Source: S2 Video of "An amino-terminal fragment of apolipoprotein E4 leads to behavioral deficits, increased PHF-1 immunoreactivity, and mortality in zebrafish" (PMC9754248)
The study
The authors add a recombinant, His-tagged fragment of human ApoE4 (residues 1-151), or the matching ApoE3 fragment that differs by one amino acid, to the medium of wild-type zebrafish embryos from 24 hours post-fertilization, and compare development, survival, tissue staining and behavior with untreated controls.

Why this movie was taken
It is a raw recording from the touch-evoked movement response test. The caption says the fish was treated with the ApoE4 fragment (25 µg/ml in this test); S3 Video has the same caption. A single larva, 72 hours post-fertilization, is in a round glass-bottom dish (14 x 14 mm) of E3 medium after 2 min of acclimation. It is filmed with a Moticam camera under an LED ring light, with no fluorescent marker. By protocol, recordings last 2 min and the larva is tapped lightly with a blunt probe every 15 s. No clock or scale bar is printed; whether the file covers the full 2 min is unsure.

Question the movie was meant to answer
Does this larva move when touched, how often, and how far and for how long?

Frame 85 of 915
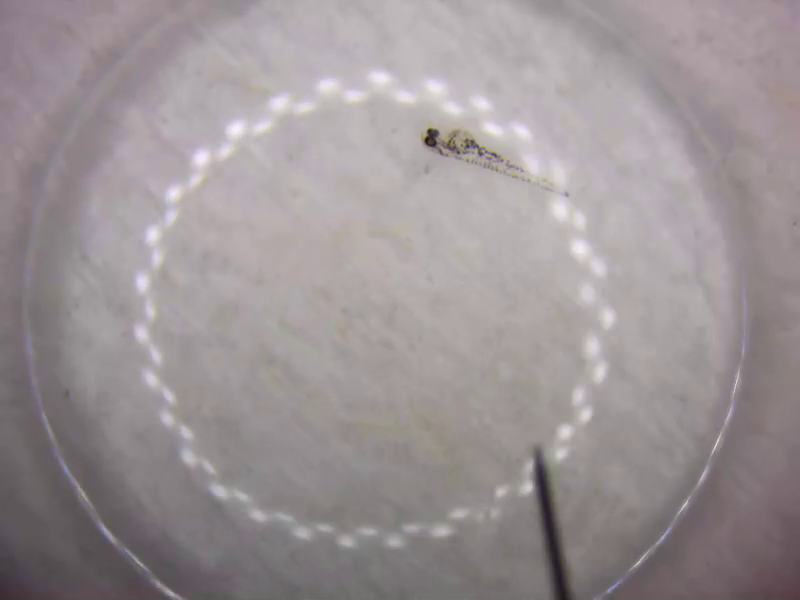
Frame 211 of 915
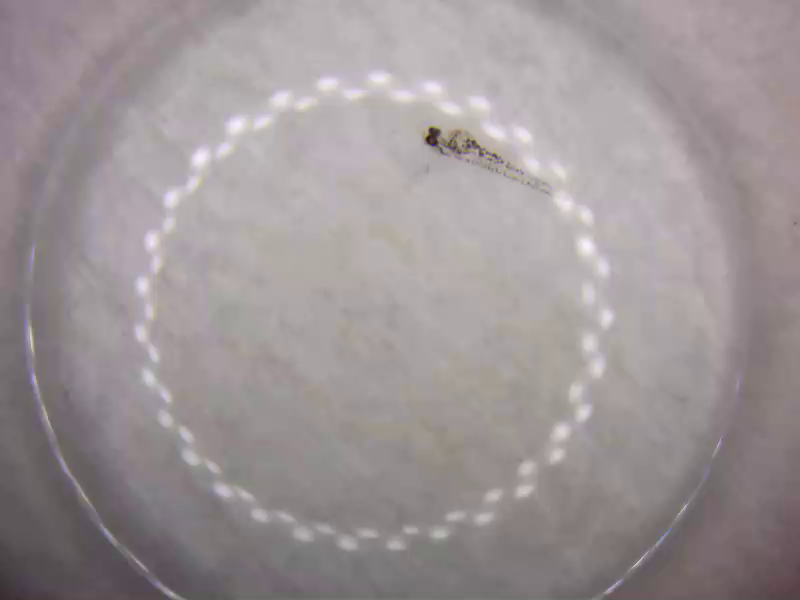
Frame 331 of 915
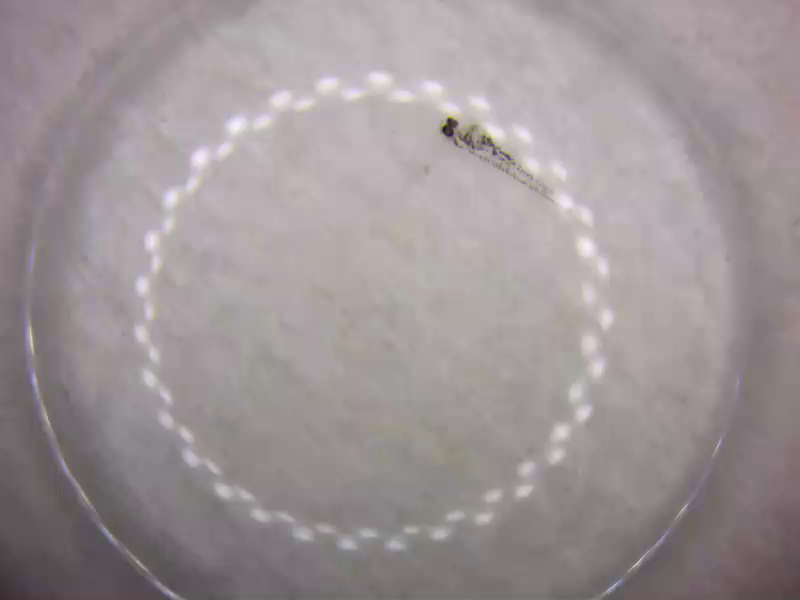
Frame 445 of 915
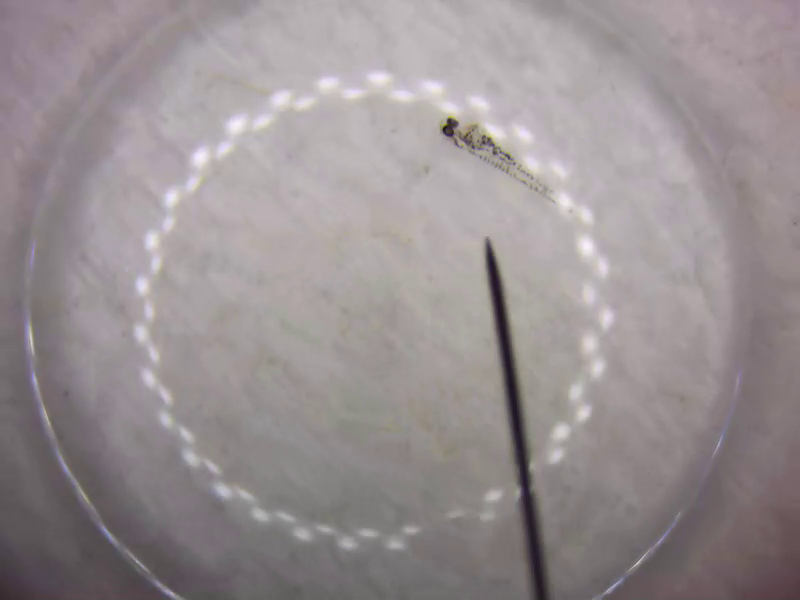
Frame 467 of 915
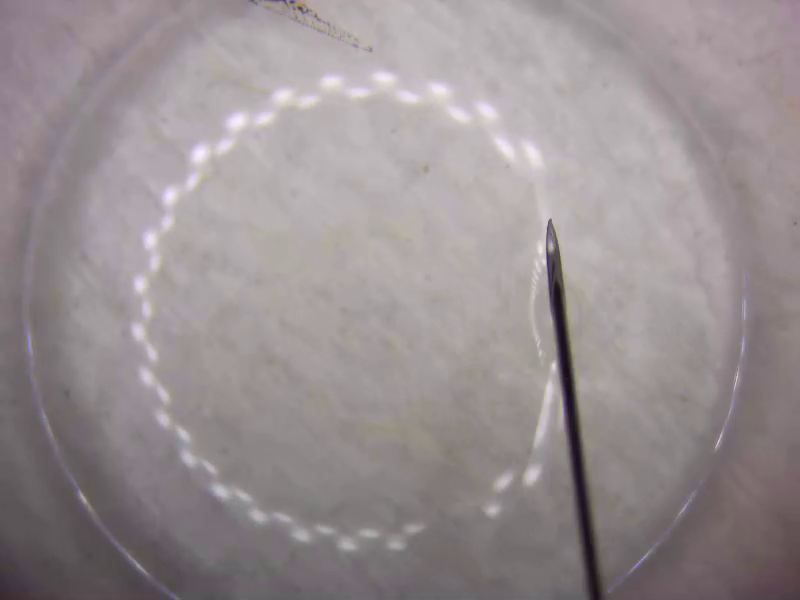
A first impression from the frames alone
Tail touch evokes swims but head touch never does. Frames and notes: two of three tail contacts were followed by a head-first swim (by frame 465 and by frames 581-587). All three head contacts (about 255-261, 713-727 and 863-875) only moved the larva with the probe. Established knowledge: trigeminal input to the Mauthner cells and their homologues is normally a strong escape trigger, so the head would be expected to respond at least as well as the tail. Inference: the failed head touch between and after successes argues against global paralysis and against simple warming-up. Trigeminal or hindbrain recruitment may be weak, or slow head pushes may be poor stimuli. The counts are too small to exclude chance, and the notes record another treated larva (S3) swimming after head contact.

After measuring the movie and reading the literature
Tail-only touch swimming looks like chance
In this one recording a treated zebrafish larva swam after two of three tail touches and none of three head touches, but so few touches are easily explained by chance and uneven hand-held prodding, and the other treated larva filmed swam at once when touched on the head.

A selective head deficit could not be tested properly here: the movies hold no record of force and no clearly visible head contact in an untreated fish. What can be checked is the count, and in this one larva it is right. A frame-difference trace finds six probe visits. Three reach the tail. The first sweeps it aside without a swim. In the second the probe rests on or beside the tail for about a dozen frames with no effect, then drags it, and the larva is across the field by the next decoded frame. The third, a light tip contact, is followed at once by a swim. Three reach the head. The larva moves only with the probe, by about 16, 230 and 61 pixels at the eye, and lies still after release. The last 'head' contact is really at the front of the yolk, behind and below the eye.

The reading built on this does not survive. Two of three against none of three arises readily by chance (two-sided p = 0.40), and the two swims are consecutive visits, so site is mixed up with time. The other treated larva, S3, swims on its first head contact, fails two head pushes, swims after trunk/tail contact and swims again when the probe nears its head at the frame edge. 'Never' therefore holds for one of two treated fish.

Some evidence leans the other way. Pooled treated touches still favour the tail, 3 of 4 against 1 of 6 or 2 of 7, though p is 0.19 or 0.24 and the touches come from two fish. The second head contact towed the larva about 4.5 mm without a swim, so weak force does not explain every failure. The control mostly swam after tail or trunk contact, with one clear failure.

The most economical account is a larva near threshold, prodded unequally by hand. That cause is inferred. The film is too slow to see a C-bend, so it says nothing about Mauthner recruitment.

The source paper reports fewer than half of taps answered, without significance, and does not separate taps by site; two of six fits that. Published work that separates head from tail uses controlled pulses and high-speed video, and in auts2a mutants the escape defect persists on tail stimulation. A head-selective effect of the ApoE4 fragment remains possible but unsupported, about 3%.

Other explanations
1. Treatment-specific weakness of trigeminal or hindbrain drive (about 3%). For: head 0/3 here, tail lean in pooled treated data; paper reports fragment in hindbrain and abnormal hindbrain folding. Against: S3 head swim. Untested: control head rate, neural activity, C-bends.
2. Real head/tail difference from mechanics, independent of treatment (about 7%): pushes that tow the larva are poor taps, or a probe ahead of the snout blocks forward swimming. For: H2, H3 and both S3 head failures are sustained pushes. Against: T2 was also sustained contact and ended in a swim; H1 was a short push and failed. Not separable without matched force.
3. Fatigue or habituation (about 1%). For: the last two S2 touches fail. Against: T1 and H1 failed before the two swims; S3 swims on its last two touches.
4. Swims missed by frame skipping (about 1%). Against: pose is static after release in all three head contacts; only a bend in place, or one hidden in the tow, could be missed.
5. Complete paralysis or death: excluded by the swims at T2 and T3.

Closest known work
Nearest: PMC8503961 (opened, passages only). auts2a mutant zebrafish larvae given water pulses at the ear/head and, separately, the tail, with high-speed recording; mutants show failures and longer, more variable latencies to head stimuli, and defects persist with tail stimulation. Same: head and tail escape tested separately in poorly responding larvae. Differs: mutant, restrained, timed stimuli, fast video; defect not confined to the head. What would be left as new is an ApoE4-fragment head-selective deficit, which is not shown here.
PMC6449028 (opened, passages only): head touch or shock in 3-4 dpf larvae drives trigeminal input to the M-cell; stimuli set 20% above each threshold; input-specific habituation. Differs: untreated, calibrated, 120 pulses. It shows why an unthresholded tap cannot define a head deficit.
PMC4904276 (abstract only): turning depends on position and number of Rohon-Beard neurons stimulated. Differs: targeted Rohon-Beard stimulation, no head comparison seen in the abstract.
PMC9754248 (source, opened): lowered response overall; no contact site.
Three touch-site searches and one ApoE4 search returned no ApoE4 head-versus-tail result.

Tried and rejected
Automatic probe-tip speed to compare force at head and tail: rejected, reflections from the dimpled water surface shift the 'tip'. Darkest-pixel eye finder locked onto the frame corner in many frames; replaced by background-subtracted segmentation, which agrees with the S2 images. After T2 the 'eye' it gives at (266,4) is body at the frame edge, so an earlier eye-based swim distance for T2 and T3 was dropped in favour of the tail end. In S3 its early entries (55, 111, 235) have oversized areas and merge other objects, so no S3 distance is claimed. S1 as head-touch control: rejected, possible head contacts are off frame or unclear. Fatigue by order: rejected as sole cause, since failures also precede the swims. Exact time base: not recovered from the frames.

